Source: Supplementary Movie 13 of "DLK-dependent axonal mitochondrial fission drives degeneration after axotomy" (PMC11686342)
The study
The authors cut single axons of human iPSC-derived glutamatergic neurons (i3Neurons) with a laser, film the axon on the cell-body side of the cut, and test what the kinase DLK does in the injury response.

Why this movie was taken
It is the vehicle (DMSO) control for a matching movie of neurons given the DLK inhibitor GNE3511; drugs were added one hour before cutting. Neurons are 10 to 14 days old, plated in the centre of a dish so that single axons grow outwards. Green is a GFP targeted to mitochondria (mitoGFP). Single panel, two-photon microscope. By the methods, five images were taken before the cut, then imaging continued for 5 min, one image every 5 s; the printed clock runs from 00:00 to 05:20 (minutes:seconds, although labelled "sec"). The site of the cut is not labelled in the first and last frames. Scale bar 25 µm.

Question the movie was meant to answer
In vehicle-treated neurons, do the number, length or shape of mitochondria in the axon change after a laser cut, and if so, when and where?

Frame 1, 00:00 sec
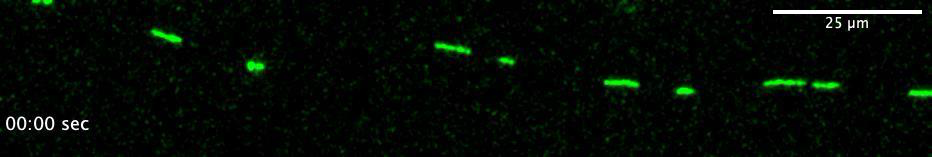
A single axon of a human glutamatergic neuron crosses the field, visible only through its mitochondria because mitoGFP leaves the axonal membrane and cytoskeleton dark. Axonal mitochondria make ATP and buffer calcium. In neurons generally, kinesin and dynein carry some along microtubules while others stay docked, and their length reflects the balance between fusion, by mitofusins and OPA1, and Drp1-driven fission.

By the clock and methods, this axon is still uncut. About ten mitochondria lie in single file, tracing its path, as separate rods roughly 3 to 7 µm long with bare stretches between them, the widest near 30 µm. Most are smooth and elongated; the shortest are stubby, one slightly lobed. There is no general rounding or beading, so the network looks healthy, although one frame cannot show which mitochondria are moving or whether short ones arose by recent fission.

The laser cut will probably let calcium flood in and depolarise the axon, which in other systems can arrest transport and trigger fission. DLK, an axonal stress kinase, is uninhibited here, since this neuron received only DMSO. The experiment asks whether these rods shorten, round up or multiply, and whether any change starts at the cut and spreads toward the cell body. Neither the cut site nor the cell-body side can be identified yet.

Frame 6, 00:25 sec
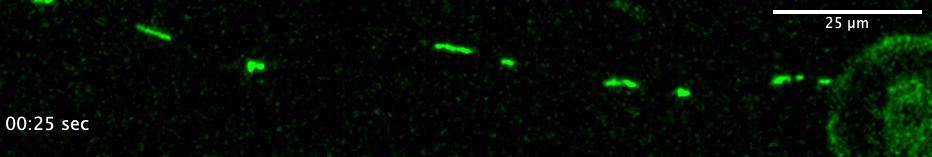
The laser has now injured the axon: between 00:20 and 00:25 a diffuse, ring-shaped glow about 15 µm in radius engulfs the mitochondrion at the field edge. It is probably a cavitation bubble or damage autofluorescence rather than a cell, and it hides the lesion itself. Since the cell-body side is filmed, the soma should lie in the opposite direction.

The response is immediate and graded. The two rods nearest the lesion, stable for the preceding 20 s, are now a short piece plus a dot and a single stub. The next rod, about 30 µm from the glow, looks pinched, while those farther away keep their shape. This could be calcium-triggered constriction and fission, but the remaining pieces span less than the original rods, so shrinkage, direct laser damage or GFP loss may contribute.

Before the cut, one distant rod slid about 2 µm away from the future lesion, probably retrogradely, while the others stayed essentially docked.

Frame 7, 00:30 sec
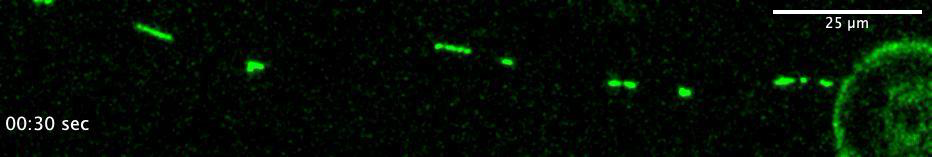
The injury response is moving along the axon toward the presumed cell body, with mitochondria constricting, separating and shortening. The rod about 35 µm from the glow, pinched at 00:25, now reads as two short pieces with a narrow gap, and its overall span has dropped from about 6 to 5 µm. The stubs on either side of it are compacting too: the one about 25 µm away from roughly 3.3 µm before the cut to 2.6 µm, and the one about 55 µm away from 2.9 to 2.5 µm. The long rod about 60 µm away keeps its length, and its uneven brightness is no greater than before the cut; the mitochondria beyond about 95 µm also keep their shape. The visible response therefore reaches about 55 µm within 10 s of the last uncut image.

That order and speed would suit a calcium or depolarisation signal travelling inside the axon, and a change 55 µm away argues against direct laser damage there. Drp1 may be completing the cut, but matrix GFP cannot show whether the outer membrane has divided: in rat cortical neurons, calcium entering the matrix constricts the inner compartment without matching outer-membrane constriction (PMC5472732). The two halves stay almost in place, so transport is not separating them. The glow has drawn in by about 1 µm.

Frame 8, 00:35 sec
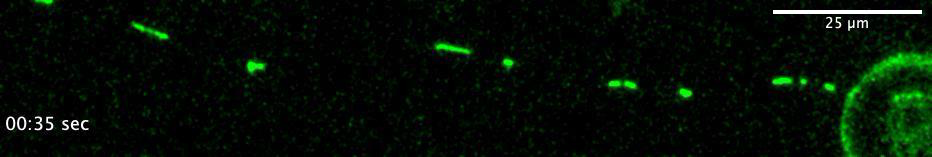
The injury response keeps advancing, now as compaction rather than division. The stub about 55 µm from the lesion shortens further, from about 2.5 to 2.2 µm, and turns from an oblong toward a round spot. The long rod just beyond it, about 60 µm away, keeps its full length of about 6.5 µm as one smooth piece, and the mitochondria near and beyond 100 µm keep their shape. A boundary between changed and unchanged mitochondria thus lies at about 55 to 60 µm, as a signal spreading inside the axon would leave. Calcium-loaded matrix remodelling could produce this rounding without fission; a short mitochondrion may simply be too small to divide visibly.

The mitochondrion about 35 µm away stays split in two with its gap unchanged, so that separation has now held across two frames and looks more like real fission. Beyond 100 µm, the distant rod moves about 0.7 µm farther from the lesion, so transport there may not have stopped.

The ring of glow has shrunk by another 1 to 2 µm, which suits a dissolving cavitation bubble better than fixed damage. The nearest fragment has shifted about 0.6 µm toward it and slightly sideways, while the two pieces behind it barely move, perhaps because the cut end is being pulled.

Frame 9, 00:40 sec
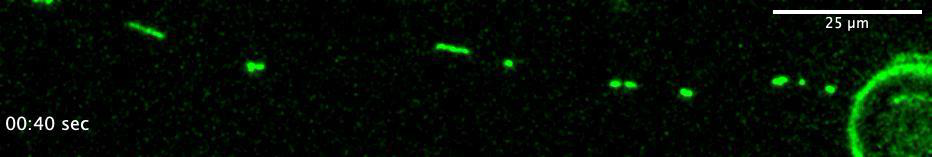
The axonal mitochondria are compacting in sequence away from the lesion, with little sign of new division. The stub about 55 µm away has now rounded up to about 2 µm, from nearly 3 µm before the cut. The 60 µm rod may be starting to shorten, from about 6.5 to 6 µm, though it remains a single piece. Near the cut, the larger fragment draws in from about 3.5 to 3.2 µm, while the dot beside it is unchanged. The two halves of the rod about 35 µm away stay put, and the gap between them darkens as each half becomes more compact. Rounding like this would suit calcium-loaded, depolarised mitochondria losing their tubular shape, probably through matrix swelling or remodelling.

The lobed stub about 100 µm away is unchanged. Beyond it the long rod stays intact and slides roughly another 0.6 µm away from the lesion, evidence that slow transport, probably retrograde, continues there, so the response has not visibly reached that far.

The ring has shrunk by about 1 µm more, again like a collapsing bubble. A bright streak inside stays nearly in place, possibly a remnant of the engulfed mitochondrion.

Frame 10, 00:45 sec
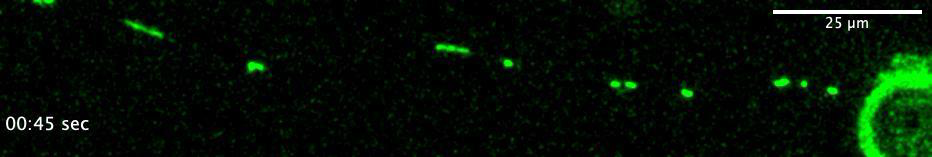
The cut end of the axon is probably being drawn passively toward the lesion. The three mitochondrial pieces nearest the glow shift together by about 0.3 to 0.4 µm in that direction, the next stub moves less, and the split pair about 35 µm away stays put. A shared shift that fades with distance suits a stretched axon better than motor transport, though it is close to the measurement limit. The ring's edge retreats by another 1.5 µm or so and its rim thickens, so a shrinking bubble could be doing the pulling.

The injury response has probably reached the long rod about 60 µm away, which is now about 5.8 µm long against 6.5 µm before and just after the cut, while the stub beside it stays round at about 1.9 µm. Shortening without division means the rod is being remodelled before any split. The near fragments hold the compact size seen at 00:40, which makes that change real rather than flicker. No new division is visible: the pair keeps its gap and the rod beyond 100 µm remains single and at full length. The streak inside the ring has largely gone, which weakens its identification as a surviving mitochondrial remnant; it may have dispersed or left focus.

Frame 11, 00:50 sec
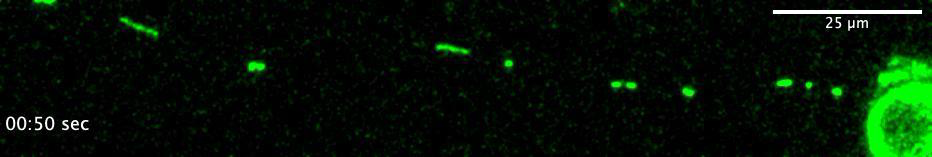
The axon stump is being stretched toward the lesion, and the pull is now clearer than in the last interval. The two mitochondrial pieces nearest the glow move about 0.8 µm toward it, the next about 0.5 µm, and the stub and split pair behind them 0.2 µm or less, while the long rod about 60 µm from the original glow stays put. Motors would move organelles individually, so this graded shift probably reports axon and attached organelles being drawn along together, with tension lost to the axon's elasticity and adhesion to the dish.

The ring draws in by another 1.3 µm or so, brightens and leaves a separate arc outside it, as if a collapsing bubble were concentrating and shedding fluorescent debris.

The distant rod slides about 0.8 µm the opposite way, which the pull cannot explain; active, probably retrograde, transport therefore persists there. No mitochondrion visibly divides, and the split pair keeps its gap.

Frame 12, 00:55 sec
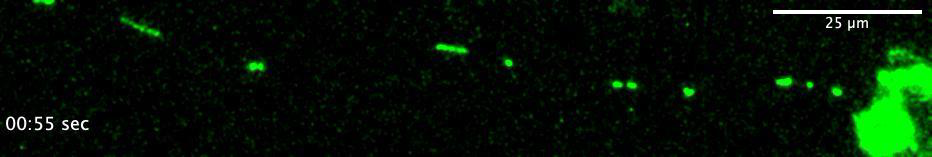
The bubble at the lesion has probably collapsed, and the pull on the axon stump has stopped with it. Within 5 s the hollow ring becomes a solid, irregular mass that reaches about 2 µm closer to the stump and merges with the outer arc, too abrupt a change for a cell and more like a collapsing interface leaving aggregated, fluorescent debris.

The three nearest mitochondrial pieces, drawn in by up to 0.8 µm last time, now stay within about 0.2 µm of their positions. They do not spring back, so the stump may still be stuck to the debris, or the axon may have relaxed at its new length; simple elastic stretch alone would predict recoil.

No mitochondrion clearly divides: the split pair keeps its gap and the 60 µm rod stays single, its faint beading within earlier flicker. The distant rod stops sliding away and sits perhaps 0.3 to 0.5 µm back toward the lesion, which could be a pause or brief reversal of transport, so its retrograde run was not continuous.

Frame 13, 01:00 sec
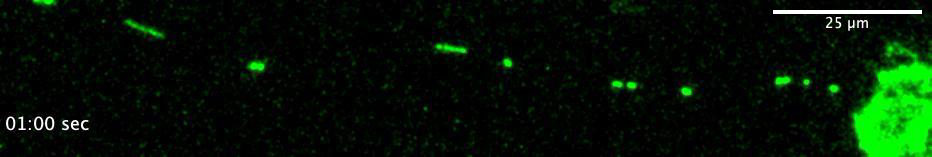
The axon stump is now partly recoiling, so the pull toward the lesion has eased. The two mitochondrial pieces nearest the damage slip back about 0.5 µm and slightly sideways, the larger piece behind them moves less, the stub about 0.4 µm, and the split pair not at all. Such a shared movement suits elastic axon shortening better than motors, though it is small. It corrects my 00:55 suggestion that the stump would not spring back: recoil was delayed, perhaps until its attachment to the debris loosened.

The lesion mass spreads away from the stump and becomes mottled, so it is still reorganising and was not a finished, solid aggregate.

The distant rod slides another 0.6 µm or so toward the lesion, while its neighbours barely move. Its second step in this direction makes a genuine reversal, probably to kinesin-driven anterograde transport, more likely than a pause.

No mitochondrion visibly divides. The 60 µm rod and distant rod both look smooth again, so their faint beading did not progress to fission.

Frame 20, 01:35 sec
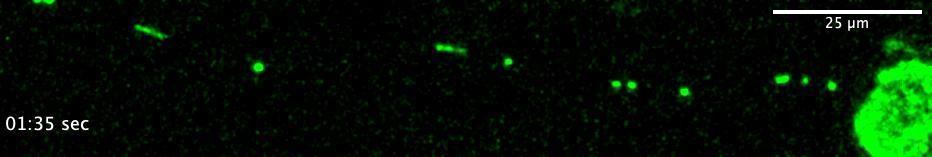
The injury response may now be reaching mitochondria about 100 µm or more from the lesion, as shortening rather than division. The lobed stub there loses its lobe within 5 to 10 s, then rounds up gradually from about 2.7 to 1.7 µm. The distant rod shortens from about 7 to 5.5 µm: its front, facing the lesion, stalls after 01:05 while its rear keeps catching up. The net shift toward the lesion still supports reversed transport, but later movement is mostly contraction. Calcium- or depolarisation-driven remodelling could explain both, with the nearer one changing first; motor drag on one end or tilting out of focus could also shorten the rod.

The 60 µm rod constricts off-centre at 01:25 and 01:30, then looks continuous again, so no fission is completed. The split pair stays separate.

The stump recoils only another 0.3 µm or so, while the lesion mass becomes more mottled inside an almost fixed edge, suggesting that mechanical disturbance is nearly over.

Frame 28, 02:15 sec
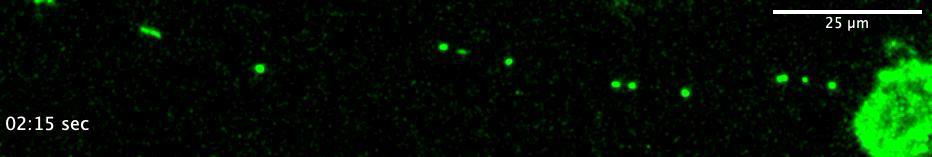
The injury response has now probably produced a second mitochondrial fission away from the cut end. The rod about 60 µm from the lesion thins off-centre, shows a gap by 01:50 and is clearly in two by 02:00. The piece on the presumed soma side rounds up in place, while the smaller, dimmer piece shifts only about 0.3 to 0.5 µm toward the lesion. Together they span about 5 µm, close to the rod's length at 01:35 but only three quarters of its length before the cut, so the rod contracted first and much of the gap comes from each half compacting. Separation about 85 s after injury, where the rod had constricted and recovered at 01:25 to 01:30, suits a primed site at which Drp1 may have assembled slowly. In rat cortical neurons, reversible inner-compartment constrictions at fixed sites often precede division (PMC5472732), although matrix GFP cannot confirm outer-membrane scission here.

The distant rod shortens from about 5.5 to 3.5 µm with both ends drawing inward, which favours intrinsic contraction over one-ended motor drag and weakens my reversed-transport reading; tilt remains possible.

The nearer fragments and split pair barely move, so stump recoil has essentially ended. DLK's role cannot be judged without the inhibitor movie.

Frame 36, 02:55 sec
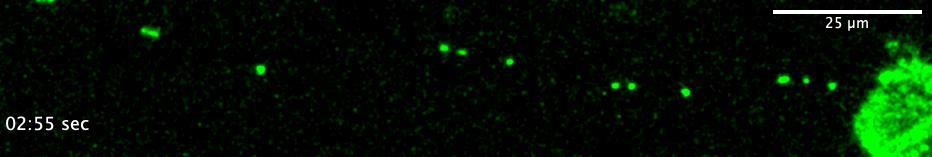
The mitochondrial response is levelling off, with fragments staying separate and no new division visible in these 40 s. The two pieces of the 60 µm rod hold their gap almost unchanged, which strengthens the case for real fission over a passing constriction. The pair about 35 µm away also stays apart. None visibly rejoins or lengthens, so there is no sign yet of recovery by fusion.

The distant rod is still contracting, but only from about 3.5 to 3 µm, against roughly 2 µm of shortening in the previous 40 s, and it remains single and nearly in place. Such slowing would suit a transient trigger, perhaps a calcium rise that is now being cleared, or a mitochondrion nearing its most compact shape. The fragments keep their matrix GFP, which argues against widespread inner-membrane rupture but says nothing about membrane potential.

The stump is mechanically quiet: the nearest pieces shift by no more than about 0.3 µm, and the lesion mass keeps its edge.

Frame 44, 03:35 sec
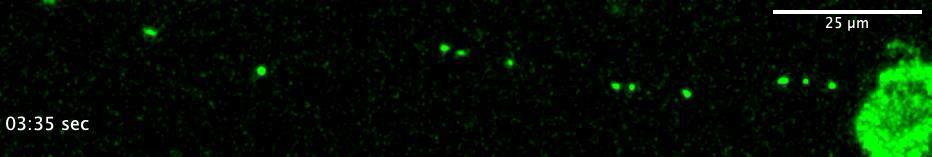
The injury response has now probably reached the farthest mitochondrion in view, about 130 µm from the lesion, which kept a length near 4 µm for the first two and a half minutes. Between about 02:55 and 03:30 it shortens to about 2 µm: its end toward the presumed soma draws in by nearly 2 µm, and its two lobes become one, while the end facing the lesion stays put. It lies against the image border and dims as it shortens, so partial exit from view could exaggerate the change. Coming after the stub near 100 µm and the rod beyond it, this late change fits a response that is still travelling but much more slowly than near the cut.

The distant rod next to it is also still compacting, from about 3.1 to 2.4 µm, roughly 40% of its length just before the cut, with little net displacement. It briefly looks dumbbell-shaped at 03:00 and 03:15, then continuous again, so no fission has been completed. My "levelling off" therefore fits division better than shape change. Calcium- or depolarisation-driven remodelling could still explain both contractions.

Both separated pairs keep their gaps with no sign of refusion. The other mitochondria shift by no more than about 0.2 µm, so no directed transport is evident among them. The lesion mass barely changes outline, leaving the stump mechanically quiet.

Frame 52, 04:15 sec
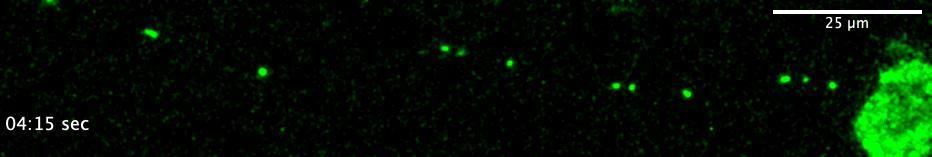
The injured axon has now settled into a fragmented, compact state, with no visible division or refusion over these 40 s. The rod beyond 100 µm from the lesion holds at about 2.3 to 2.6 µm, and the border mitochondrion about 130 µm away, the last to contract, holds near 2 µm, both apart from frame-to-frame flicker. The shape change I called ongoing at 03:35 has therefore stopped all along the visible axon, or become too slow to measure. The trigger, perhaps calcium, may have been cleared, or each mitochondrion may be as compact as it can get.

Both separated pairs keep their gaps, so any recovery by fusion takes longer than the minutes filmed so far. The small dot between the two larger pieces near the lesion and the dimmer half of the 60 µm pair look weaker at times; this could be focus, bleaching or matrix GFP loss. A very faint spot on the presumed soma side of that pair at 04:15 may be noise or a dim mitochondrion and needs later frames.

Shifts of 0.3 µm or so show no directed transport.

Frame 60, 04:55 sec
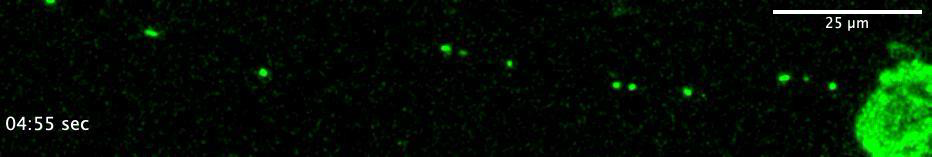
The injured axon stays in its fragmented, compact state, with no visible division, refusion or regrowth of mitochondria over these 40 s. Both separated pairs keep their gaps to within about 0.3 µm, and the rod beyond 100 µm from the lesion varies around 2.3 to 2.6 µm without a trend. The border mitochondrion about 130 µm away stays near 2 µm while its brightness recovers, so its shortening was not simply a drift out of view. This second stable interval strengthens the view that contraction has ended, so the injury signal, perhaps calcium, now causes no further measurable remodelling; the mitochondria have not recovered their original shape either.

The faint spot I noted at 04:15 beside the 60 µm pair is gone 5 s later and does not return, so it was probably noise rather than another mitochondrion. The small dot between the larger pieces near the lesion and the dimmer half of that pair end weaker but recover in between, so bleaching or focus is as likely as loss of matrix GFP.

No mitochondrion makes a directed run, and the lesion's edge holds, leaving the stump mechanically quiet.

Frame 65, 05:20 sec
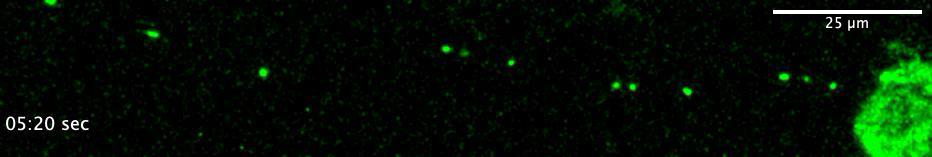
The injured axon ends the recording in the same fragmented, compact state, with no visible division, refusion or directed transport in these last 25 s. Both separated pairs keep their gaps, and the rod beyond 100 µm from the lesion still measures about 2.3 µm. The small dot near the lesion and the dimmer half of the 60 µm pair flicker without a clear trend here; their slower dimming over the preceding minutes is shared by the other fragments and the lesion debris, so bleaching is a simpler explanation than matrix GFP loss.

In this single vehicle-treated axon, then, mitochondria became shorter and more numerous, with shortening the larger effect: their summed length roughly halved, while three rods divided. The first change followed distance from the lesion: by 00:30 out to about 55 µm, about 00:45 at 60 µm, 01:05 near 100 µm, about 01:25 near 115 µm and about 03:00 at 130 µm. The lasting gap in the 60 µm rod came about 85 s after injury, well after it began to shorten. That slowing spread suits a travelling chemical signal, or a trigger that weakens with distance, better than fast depolarisation alone. The earliest changes are probably too quick for DLK-driven transcription, but local DLK signalling remains possible; testing it requires the inhibitor movie.

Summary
Mitochondria in this human axon are mostly docked, separate rods, with shape set by fusion, fission and matrix or membrane remodelling. From 00:00 to 00:20 they keep their form; only one distant rod slides, away from the future lesion.

Injury appears at 00:25. The two nearest surviving rods immediately become three short pieces, the rod about 35 µm away separates into two by 00:30, and stubs about 25 and 55 µm away begin rounding up. A probable cavitation bubble shrinks and collapses by 00:55, pulling the axon stump toward the lesion before it partly recoils at 01:00.

The response then spreads toward the presumed cell body in order of distance. The 60 µm rod starts shortening at about 00:45 and shows a lasting gap from 01:50. A stub about 100 µm away rounds up from 01:05, the rod near 115 µm contracts from about 01:25, and the last mitochondrion in view, about 130 µm away, shortens between about 02:55 and 03:30. Fragments stay apart to 05:20, without visible refusion. Calcium entry followed by Drp1 fission is a plausible mechanism, supported in other injured neurons, where blocking Drp1 or mitochondrial calcium uptake prevents injury-induced fission (PMC8209475), but neither was imaged here.

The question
Yes for this axon: mitochondria become more numerous, shorter and rounder. Outside the lesion glow, nine objects at 00:00 become twelve by 05:20, while mean length falls from about 5 to 2 µm. Three divisions account for the number; because summed length also roughly halves, shortening is the larger change. Frames 00:25 to 00:50 show the near changes, 01:05 to 01:35 the 100 µm stub, 01:50 to 02:15 the 60 µm separation, 01:25 to 03:35 the contraction near 115 µm, and 02:55 to 03:30 the farthest one.

The first change follows distance in every mitochondrion measured, and the spread slows, from 1 to 2 µm/s out to 100 µm to roughly 0.2 µm/s at the end. Fission does not follow distance so strictly, since the 60 µm rod divides after the 100 µm stub has begun to round. With one axon, a 20 s baseline and no uncut control, tilt, light stress or, for the mitochondrion at the image border, partial exit from view could contribute to late changes. Another vehicle-treated axon filmed in the same study also changes near the cut first and farther away a minute or more later. DLK's role needs the inhibitor movie.

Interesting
The response takes about two and a half minutes to reach 130 µm, yet in the study's calcium movie of vehicle-treated axons calcium is already raised across about 150 µm in the first image after the cut. The lag may therefore lie downstream of calcium, for instance in slow mitochondrial uptake or a dose that falls with distance. I am fairly sure of the order, less of the cause, since calcium was imaged in other axons. Image cytosolic and matrix calcium with mitochondrial shape in one axon.

The rod near 115 µm lengthens and thins from about 5 to 7 µm between 00:00 and 00:55, then contracts to less than half its starting length. Motor pulling followed by loss of pulling could explain this. I am moderately sure of the lengths, less of the cause. Volume imaging with microtubule-motor inhibitors would test it.

The 60 µm rod shortens, constricts reversibly near its middle at 01:25 to 01:30, then separates. Reversible inner-compartment constrictions prime division in rat cortical neurons (PMC5472732), so such a site may await Drp1. I am fairly sure of the sequence, unsure of the mechanism; image Drp1, an outer-membrane marker and calcium together, with Drp1 knockdown.

The stump is pulled and partly recoils, moving nearby mitochondria together. Mechanical strain might add to the injury signal, although the responses from 100 µm outward began after the pull had ended. I am fairly sure of the motion, unsure of its effect. Compare lower-energy cuts or bubbles made beside an intact axon.

